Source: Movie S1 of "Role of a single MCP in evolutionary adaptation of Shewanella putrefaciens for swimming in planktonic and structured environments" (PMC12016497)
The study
The authors examine what affects how the flagellated bacterium Shewanella putrefaciens CN-32 moves through soft agar. One focus is the gene Sputcn32_0387, which encodes MCP_0387, one of its 36 predicted chemotaxis sensor proteins.

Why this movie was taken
It is a time-lapse of soft-agar spreading assays. Three panels, labelled left to right: wild type (the parent strain, with flagellins altered so that they can be dye-labelled); Δ24 Δ0387 (lacking 24 bp upstream of the gene, and the gene itself); Δ24 (lacking only the 24 bp). Each Petri dish was inoculated with a single colony, kept at 30°C and imaged on a flatbed scanner every 15 min for 18 h; the printed clock runs from 0 h to 18 h. The standard agar is 0.25% in LB, but the caption does not name the medium. There is no fluorescent marker: grey level comes from the scan, and the methods describe subtracting the 0 min image as background. The length of the white scale bar is not stated.

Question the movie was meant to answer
How does the zone occupied by each strain change over time, and do the three strains compare similarly or differently?

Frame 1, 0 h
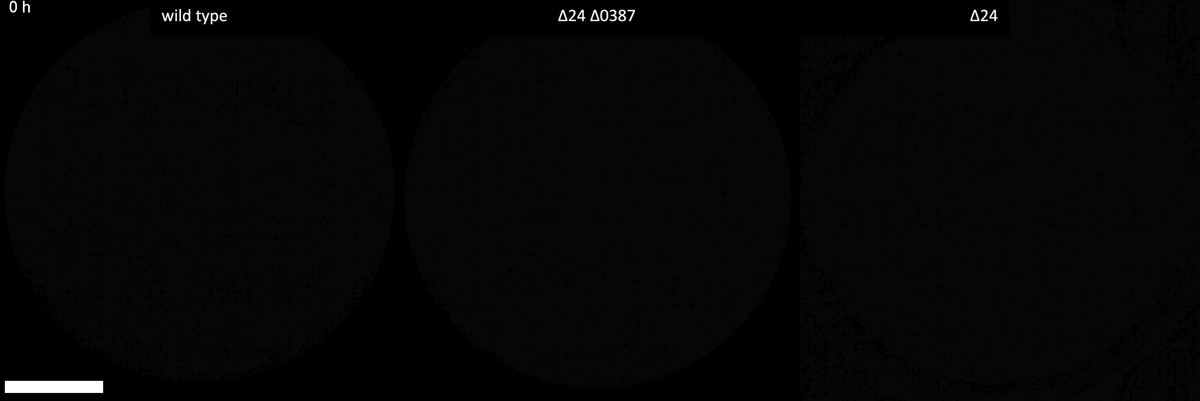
Each plate holds a population of *Shewanella putrefaciens* that should spread by combining growth with chemotactic swimming through the water-filled pores of soft agar. In this species, as known from other work, a polar flagellum does most of the propulsion, and lateral flagella help cells keep their direction. Receptors such as MCP_0387 sense chemicals and control the kinase CheA, which phosphorylates CheY; CheY then changes how the polar motor turns. As cells multiply they deplete attractants locally, making a gradient that their descendants follow outward, so the front's speed reflects growth, swimming and navigation together, including how well cells turn out of dead-end pores.

The experiment asks whether losing the 24 bp upstream of Sputcn32_0387 alters spreading, and whether also removing the receptor gene changes that outcome. The 24 bp might influence receptor expression, but that is a guess, and this assay does not measure receptor levels.

At 0 h no strain shows an occupied zone. All three plates are uniformly near-blank, as expected when the starting image is subtracted, so the inoculated cells are hidden along with the agar. The speckle in the brightened view is residual scanner noise, not microcolonies. The strains therefore start from an equivalent baseline, with no detectable growth or migration yet.

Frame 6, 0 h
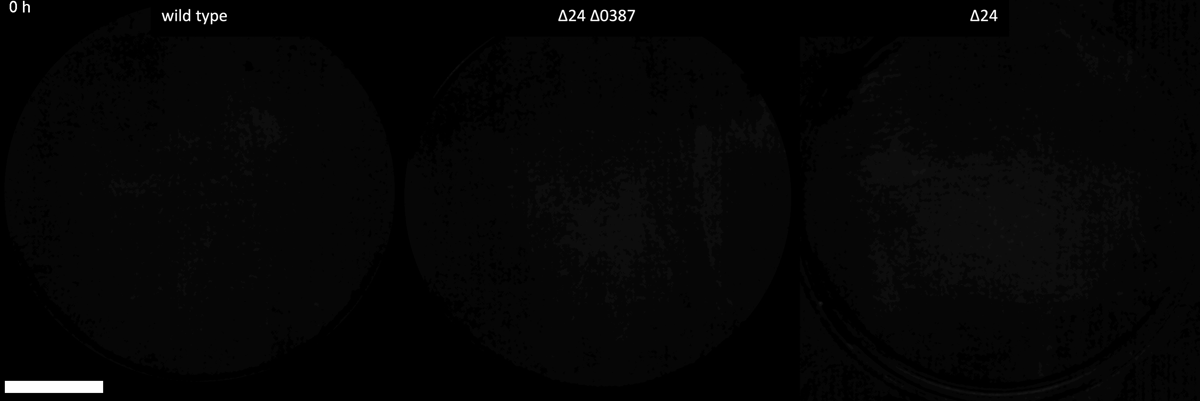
None of the three populations has yet formed a detectable spreading zone. The clock still reads 0 h, so less than an hour has passed, and the transferred cells are probably still adjusting to the agar and completing their first divisions. Until they become dense enough to scatter light and deplete attractants locally, any cells swimming out through the pores would go unseen.

The faint patches, strongest on the Δ24 plate and weakest on wild type, should not be read as faster spreading by Δ24. They amount to only about seven of 255 grey levels, are ragged and scattered, and appear across much of a dish almost at once, whereas a migrating population should expand from its inoculum as a compact disc or ring. The dish rims change too, so slight plate movement, warming or condensation is a likelier cause. The strains therefore cannot yet be ranked.

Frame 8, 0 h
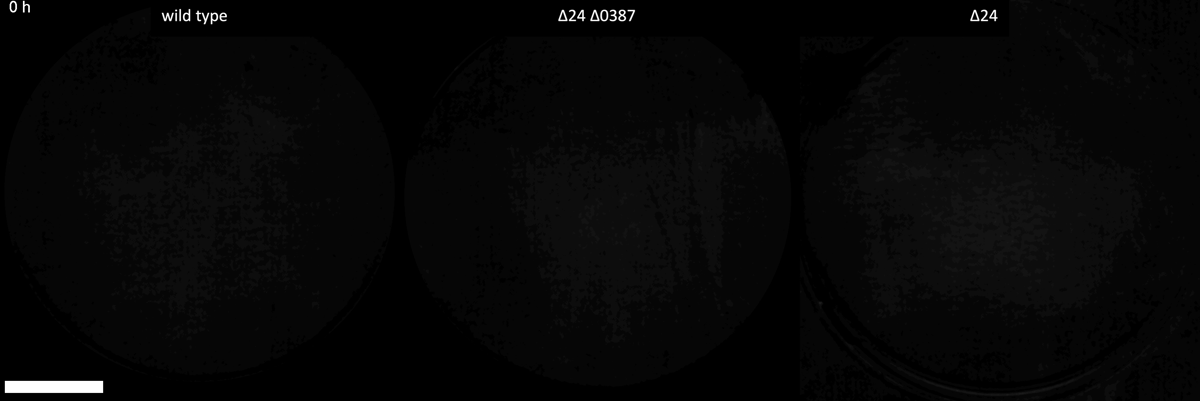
None of the three *S. putrefaciens* populations has produced a recognisable spreading zone, and the clock still reads 0 h. The haze has broadened on every plate, and wild type, nearly blank before, now shows it too. It lies only about seven grey levels above the rest of the dish, somewhat more on the Δ24 plate, has a ragged, grid-like texture and spans a quarter to a half of each dish without a dense centre or advancing edge.

A shared drift such as warming or condensation therefore remains likelier than migration. Cells repeatedly trapped in agar pores could hardly cross that distance within an hour, and the few present would be too sparse to scatter light so widely.

The cells are probably still adapting and beginning to divide. Until their descendants are numerous enough to deplete nutrients around the inoculum, they would have little self-made gradient to follow, so any effect of the 24 bp or MCP_0387 on navigation cannot yet show.

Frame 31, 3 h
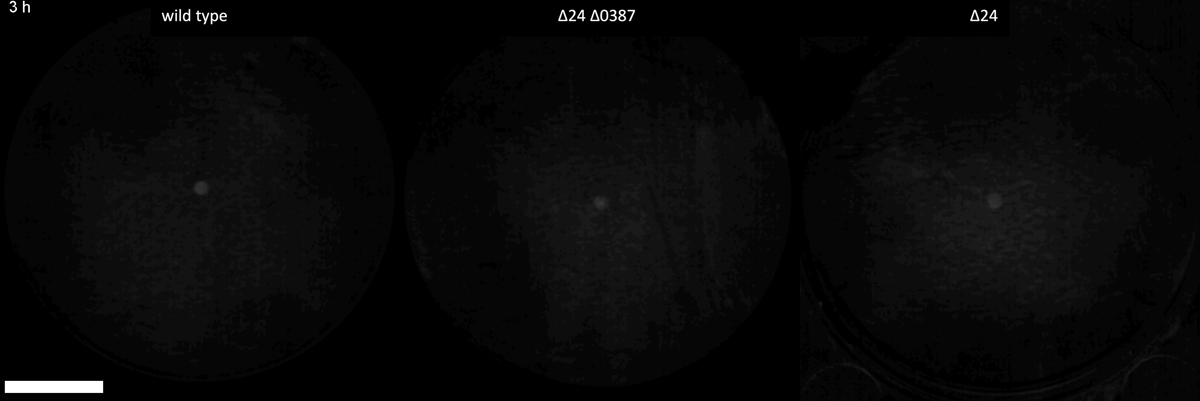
All three *S. putrefaciens* populations have now grown dense enough to see. Each forms one compact, roughly round spot, presumably at its inoculation site. Wild type becomes faintly detectable late in the first two hours, the double mutant by 2 h, and Δ24, on its brighter background, becomes distinct between 2 and 2.5 h. From 2 to 3 h each spot grows about 2.5 to 3 times brighter against its surroundings while widening much less, so local multiplication probably dominates, with little net outward movement. Cells may already be swimming beyond the visible edge, too sparse to scatter enough light.

The haze stays broad and ragged while these spots sharpen within it, which supports reading it as background rather than bacteria.

By 3 h the spots are similar in size. Wild type's slight lead in becoming visible could reflect more transferred cells or its darker background, so it is not evidence of better navigation. Loss of the 24 bp, with or without MCP_0387, has not visibly prevented early growth. No ring or travelling front has formed, so chemotactic spreading remains untested.

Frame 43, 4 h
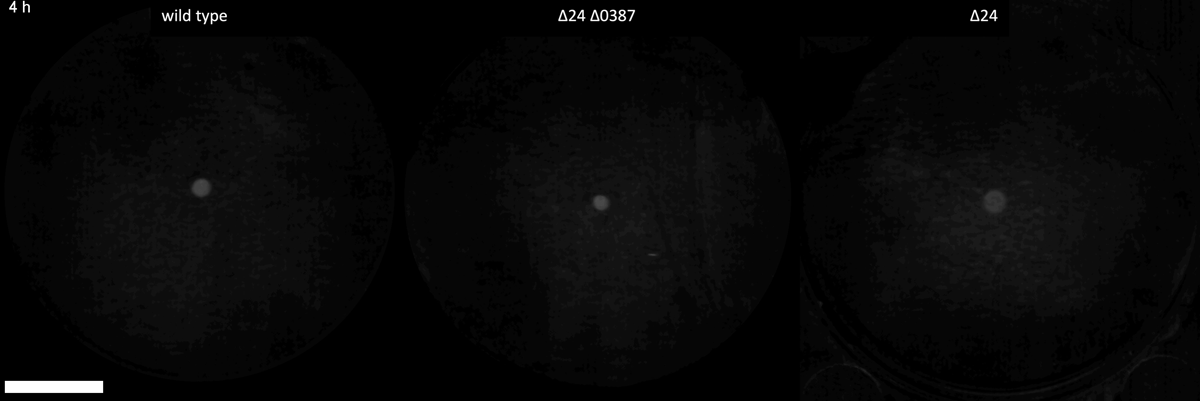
All three *S. putrefaciens* populations have begun to extend outward, but no longer equally. From near-equal sizes at 3 h, Δ24's disc widens most, by about 60%, wild type's by about 40%, and Δ24 Δ0387's least, by roughly a quarter to a third. The growth is gradual and even on all sides, as expected if cells swim and change direction through the pores while multiplying. Part of it may be sparse cells already beyond the edge becoming dense enough to see, and Δ24's brighter background could exaggerate its lead.

If the difference persists, Δ24 would spread at least as well as wild type, and the lag would appear only when MCP_0387 is missing too. That would hint that the receptor supports spreading and that losing the 24 bp does not simply silence it. A smaller inoculum or slower growth of the double mutant could still explain a difference built up in little more than an hour.

Each zone remains a filled disc without a distinct outer ring, so a travelling chemotactic band is not yet evident.

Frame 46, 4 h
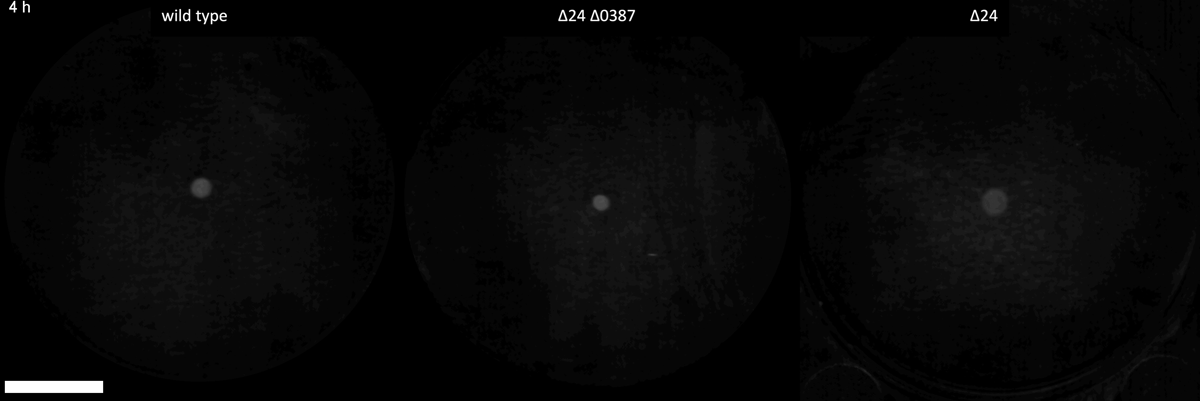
Within the same clock hour, the Δ24 population keeps moving outward, its disc widening by roughly a tenth while staying round. Wild type and Δ24 Δ0387 change little, leaving the order Δ24, wild type, double mutant.

The Δ24 disc is wider but dimmer than the other two, and nearly even in grey from centre to edge. That is what cells dispersing through the pores about as fast as they multiply would produce, whereas growth in place would make a bright, compact spot, as the double mutant's still is. It also makes a larger inoculum or faster growth a less likely explanation for Δ24's lead, although scan brightness may differ between plates.

Removing the 24 bp therefore seems to favour early dispersal only while MCP_0387 is present, perhaps through altered receptor levels, which is a guess. The differences are still small, and with no ring at any edge, a gradient-following front is not yet shown.

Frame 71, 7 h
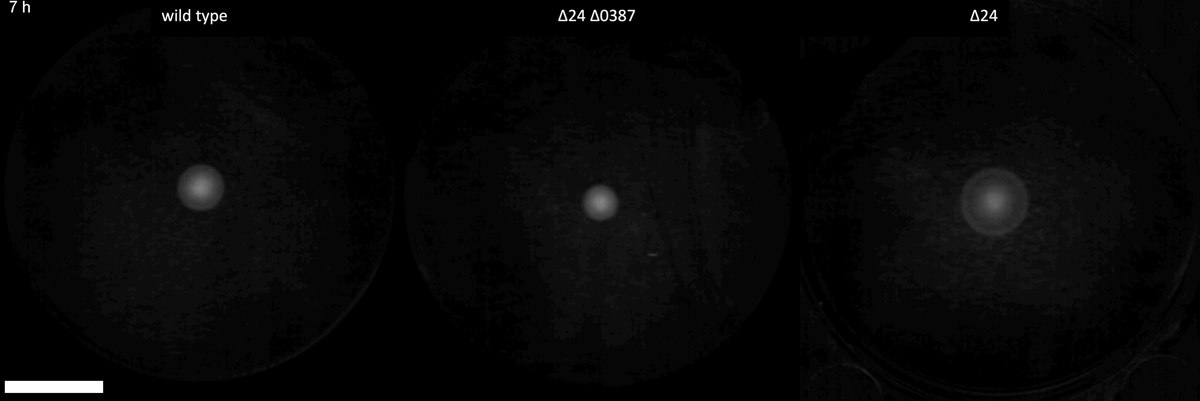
All three *S. putrefaciens* populations are now expanding faster, and Δ24 has pulled clearly ahead. From 4 to 7 h its zone widens about 2.4-fold, while wild type and Δ24 Δ0387 each roughly double. Measured as outward advance, Δ24's edge covers about 1.6 times wild type's distance and the double mutant's about three-quarters. The double mutant therefore lags but is not immobile.

Each edge gains speed over these hours, by about 1.4-fold in Δ24 and up to nearly twofold in the double mutant, whereas passive diffusion would slow. In models of chemotactic spreading through obstacles, populations likewise start hindered and approach a constant speed once cells have steepened their own nutrient gradient (PMC9119553). Δ24 is now two-tiered, with a dense core inside a broad, dimmer annulus, and since about 6 h a faint rim, slightly denser than the annulus behind it, has marked its edge. This fits vanguard cells following a self-made gradient as a travelling band, leaving others to multiply behind. Wild type shows a narrower skirt without a rim, and the double mutant's zone is mostly core.

The double mutant's centre is about as bright as wild type's, so a gross growth defect seems unlikely. MCP_0387 thus appears necessary for Δ24's gain.

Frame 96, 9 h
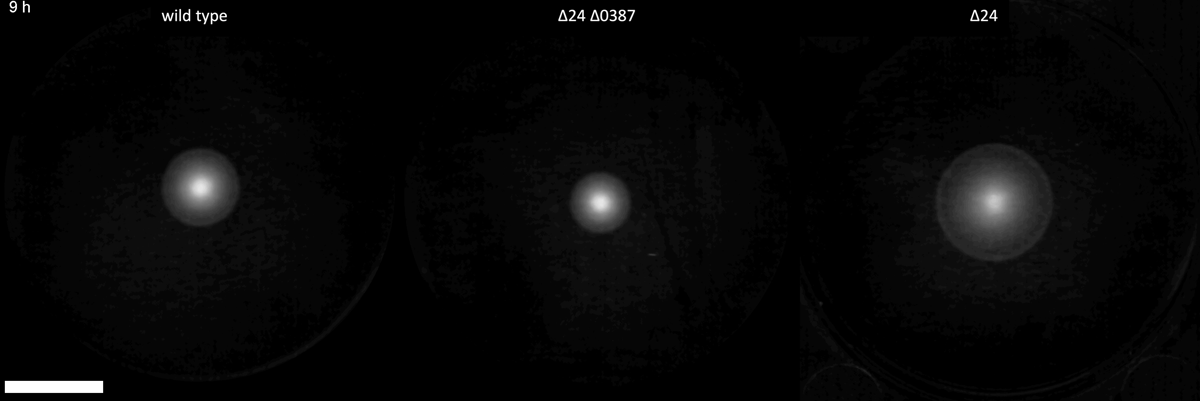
The Δ24 population remains led by what looks like a travelling band. Its thin rim, slightly denser than the zone just behind it, moves outward with the edge, which has now settled to a nearly steady pace. This fits cells following an attractant gradient that they make by consumption, although the attractant is unknown. The rim stays faint while the interior brightens strongly toward the centre, so vanguard cells probably keep dropping out of the band and multiplying behind it.

Wild type and Δ24 Δ0387 also keep spreading, and the double mutant now has a dimmer skirt around its core. Neither shows a clear rim. Wild type's density does level into a shoulder just inside its edge, so a band of its own could be hidden by its brighter interior.

From 7 to 9 h, Δ24's edge advances about 1.6 times as far as wild type's, and the double mutant's about four-fifths as far. These persistent differences in speed make a head start or larger inoculum an inadequate explanation. The double mutant's centre brightens about as much as wild type's, again arguing against a gross growth defect and supporting a need for MCP_0387 in Δ24's gain.

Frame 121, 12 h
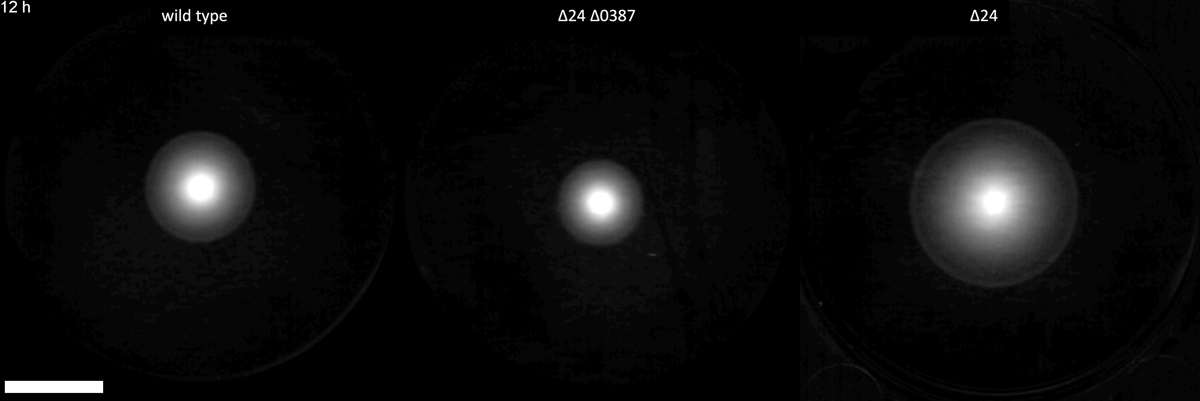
All three *S. putrefaciens* populations keep spreading at a nearly steady pace, with no sign that crowding or nutrient loss at the centre is slowing their edges. Each zone widens about 1.4-fold from 9 to 12 h. Δ24's edge advances roughly 1.6 times as far as wild type's, and the double mutant's about four-fifths as far, so the ranking holds and the absolute gaps grow.

Δ24's thin rim stays faint as it travels, while the region behind it brightens strongly. Cells joining the band by division are probably balanced by those falling behind. Their continued growth implies that the front leaves usable nutrients in its wake; in *E. coli*, migrating bands likewise deplete an attractant long before the medium is exhausted.

Wild type and Δ24 Δ0387 retain dimmer skirts around dense cores, without a clear rim. All three centres now saturate the display, so their brightness no longer tests for growth differences, although the double mutant clearly keeps multiplying.

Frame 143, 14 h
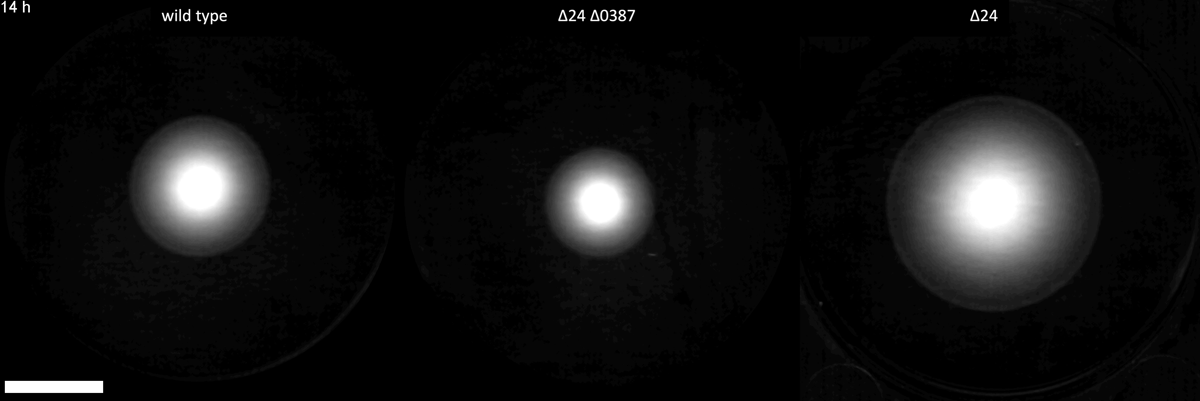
All three *S. putrefaciens* populations keep advancing without visible slowing, each widening about 1.3-fold. Δ24's edge again moves about 1.6 times as far as wild type's, and the double mutant's roughly four-fifths as far. Each strain keeps the pace it held over the previous hours, so each seems to have its own characteristic front speed. Δ24's edge is still only about halfway to the dish wall, so confinement is not yet masking differences.

Density falls outward more gradually in Δ24. Two things probably combine: local density records time since the front passed, so a faster front leaves behind a broader belt of recently settled cells, and Δ24's front is also the sparsest, with the double mutant's the densest. A faster front spreads its cells over more agar per hour. The saturated cores also expand in all three strains, but this probably marks growth crossing the display limit, not migration from the centre.

Δ24's faint rim persists, which still fits a travelling chemotactic band. The assay cannot tell whether MCP_0387 changes attractant sensing or how often cells turn.

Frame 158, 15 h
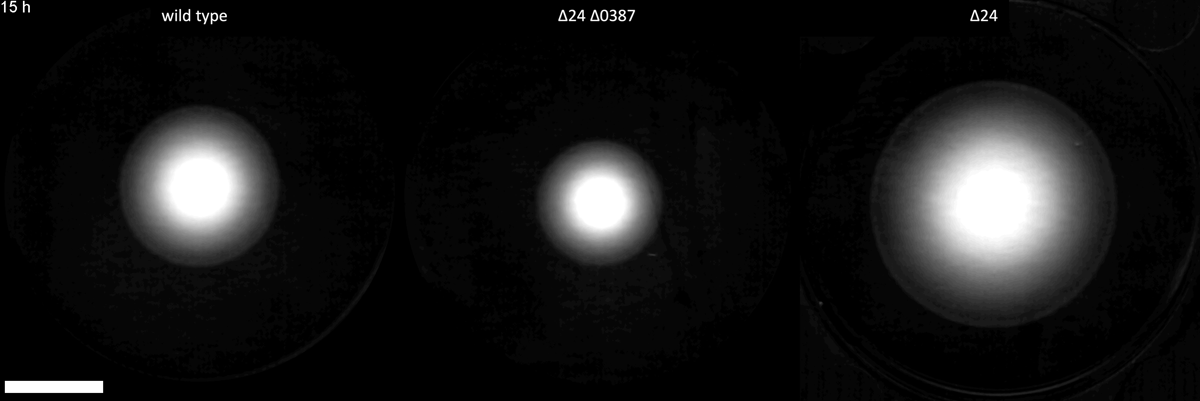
The three *S. putrefaciens* populations keep their own front speeds while growth fills in behind them. Each zone widens by about 1.15-fold, with Δ24's edge advancing roughly 1.6 times as far as wild type's and the double mutant's about four-fifths as far. Δ24's front is still well short of the dish wall and has not slowed.

The belt between front and saturated core widens only slightly within each strain, so the core boundary now nearly keeps pace with the front. This supports density recording time since cells arrived. Dividing belt width by front speed gives a delay of about 7.7 h in the double mutant, 7.9 h in wild type and 8.5 h in Δ24. At fixed places behind the front, brightness doubles about every 2.1 to 2.3 h in all three, fastest if anything in Δ24, so its longer delay probably reflects a sparser front rather than slower growth. The estimate is rough, because brightness may differ between plates and need not be proportional to cell number.

Δ24's faint rim persists, so its advantage still looks like better migration requiring MCP_0387.

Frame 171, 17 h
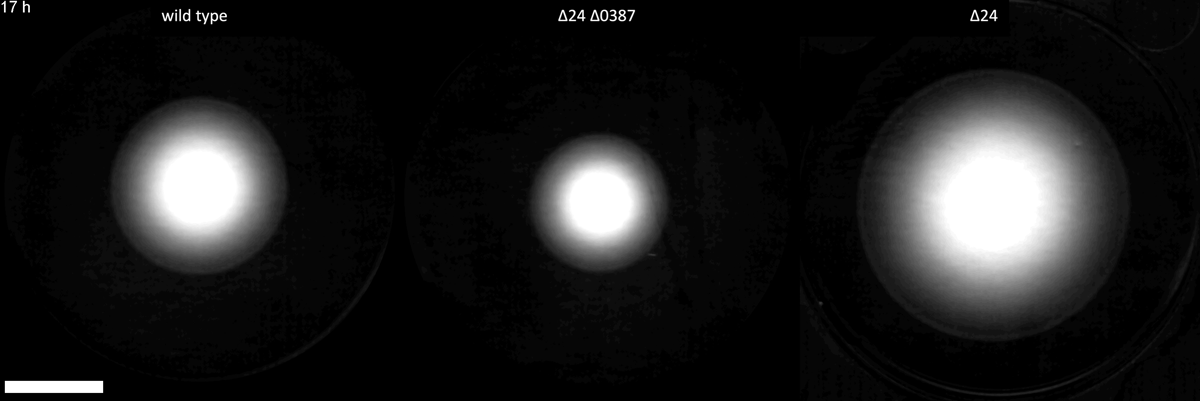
All three *S. putrefaciens* populations keep migrating outward at their own pace. Each zone widens by about a tenth from 15 to 17 h, with Δ24's front advancing about 1.5 to 1.6 times as far as wild type's and the double mutant's about three-quarters as far. Δ24 now spans roughly 70% of its dish, yet its front stays round and shows no slowing on the side nearest the wall, so nutrients ahead still appear ample.

Δ24's saturated core widens by about a third, and wild type's and the double mutant's by about a quarter, while the belt outside each stays nearly constant, again as expected if settled cells keep multiplying behind a steady front. Δ24's rim persists but is fainter than in the middle of the recording.

The double mutant also keeps a fairly sharp, advancing edge, so it probably still navigates using other receptors among its remaining 35. MCP_0387 therefore looks necessary for Δ24's gain but not for spreading itself. Without a strain lacking only Sputcn32_0387, its contribution to ordinary wild-type spreading remains uncertain.

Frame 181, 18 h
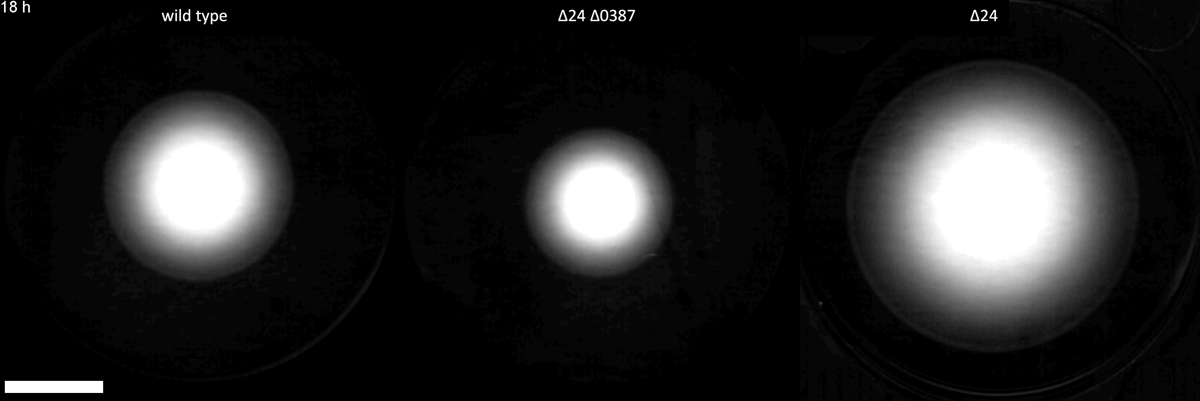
All three *S. putrefaciens* populations are still migrating when the recording ends. Each zone widens by about 7 to 8% in the last hour, with Δ24's front advancing roughly 1.5 times as far as wild type's and the double mutant's about four-fifths as far. Δ24 now spans nearly three-quarters of its dish and still shows no clear slowing. Its rim is barely detectable but still leads, while settled cells behind keep multiplying and enlarge the saturated core.

The final widths, Δ24 about 1.5 times wild type and Δ24 Δ0387 about 0.8 times, closely match the ratios of front speed. Extrapolated backward, the steady advances all start at nearly the same time, about 3.4 to 3.7 h, and Δ24's is the latest. A sustained difference in speed therefore accounts for most of the outcome, with little left for lag or inoculum size.

Losing the 24 bp thus speeds spreading, and also removing MCP_0387 reverses this to below wild type. One possibility is that the deletion raises receptor production and alters signalling to CheA, but that is a guess. With one plate shown per strain, replicates and receptor measurements are needed to test it.

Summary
*S. putrefaciens* spreads through soft agar by multiplying and swimming through its pores. As known from other work, cells deplete an attractant locally, and chemoreceptors acting through CheA and CheY bias flagellar motor switching so that cells follow the resulting gradient.

At 0 h no population was detectable. By 3 h all three formed similar compact spots, which suggests mainly local growth. Between 3 and 4 h they diverged: Δ24 widened most and Δ24 Δ0387 least. All three edges then sped up until about 7 h. By then Δ24 had a dense core inside a broad, dimmer annulus, and from about 6 h a faint rim led its front, as expected of a travelling chemotactic band; it weakened toward the end. From about 7 h all three fronts advanced nearly steadily to 18 h while cells behind kept multiplying into expanding, display-saturated cores. Δ24's front moved about 1.55 times as fast as wild type's and the double mutant's about 0.8 times. No front had clearly slowed by the end, when Δ24 spanned nearly three-quarters of its dish.

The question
All three strains spread outward as round zones, but at different speeds: Δ24 fastest, wild type intermediate, Δ24 Δ0387 slowest. The 3 h frame shows near-equal starts, 7 h the established ranking, and 14 and 18 h the widening gaps. Final widths are about 1.5 (Δ24) and 0.8 (double mutant) times wild type's. Traced backward, the steady advances all begin at about 3.4 to 3.7 h, so speed rather than a head start separates the strains.

For these plates the movie answers clearly. It answers only partly for the strains in general, because one plate each gives no measure of variation, particularly for the smaller double-mutant deficit. Δ24's gain needs the 0387 gene, but the movie does not show whether the cause is receptor level, sensing or turning.

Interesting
1. Δ24 alone shows a clear leading rim, from about 6 h. It could mean tighter attractant following or altered turning. I am confident of the rim in Δ24, but less of its absence elsewhere: wild type has a shoulder just inside its edge, and a brighter interior could hide a band. Unsaturated density profiles, single-cell tracking in agar and plates with defined attractants would test this.

2. Behind fronts of different speeds, brightness doubles at a similar rate, about every 2.1 to 2.3 h. The delay between front and saturated core is roughly 7.5 to 8 h in wild type and the double mutant and about 8.5 h in Δ24, whose front is sparsest. This suggests similar growth and points to migration as the main difference. Confidence is moderate, because plate brightness may differ and may not be proportional to cell number. Liquid growth curves and viable counts along the radius would test it.

3. The double mutant spreads more slowly than wild type, rather than matching it. MCP_0387 may support ordinary spreading, or the larger deletion may affect neighbouring genes or growth slightly. Confidence is low to moderate. A strain lacking only Sputcn32_0387, complementation and replicate plates would separate these.

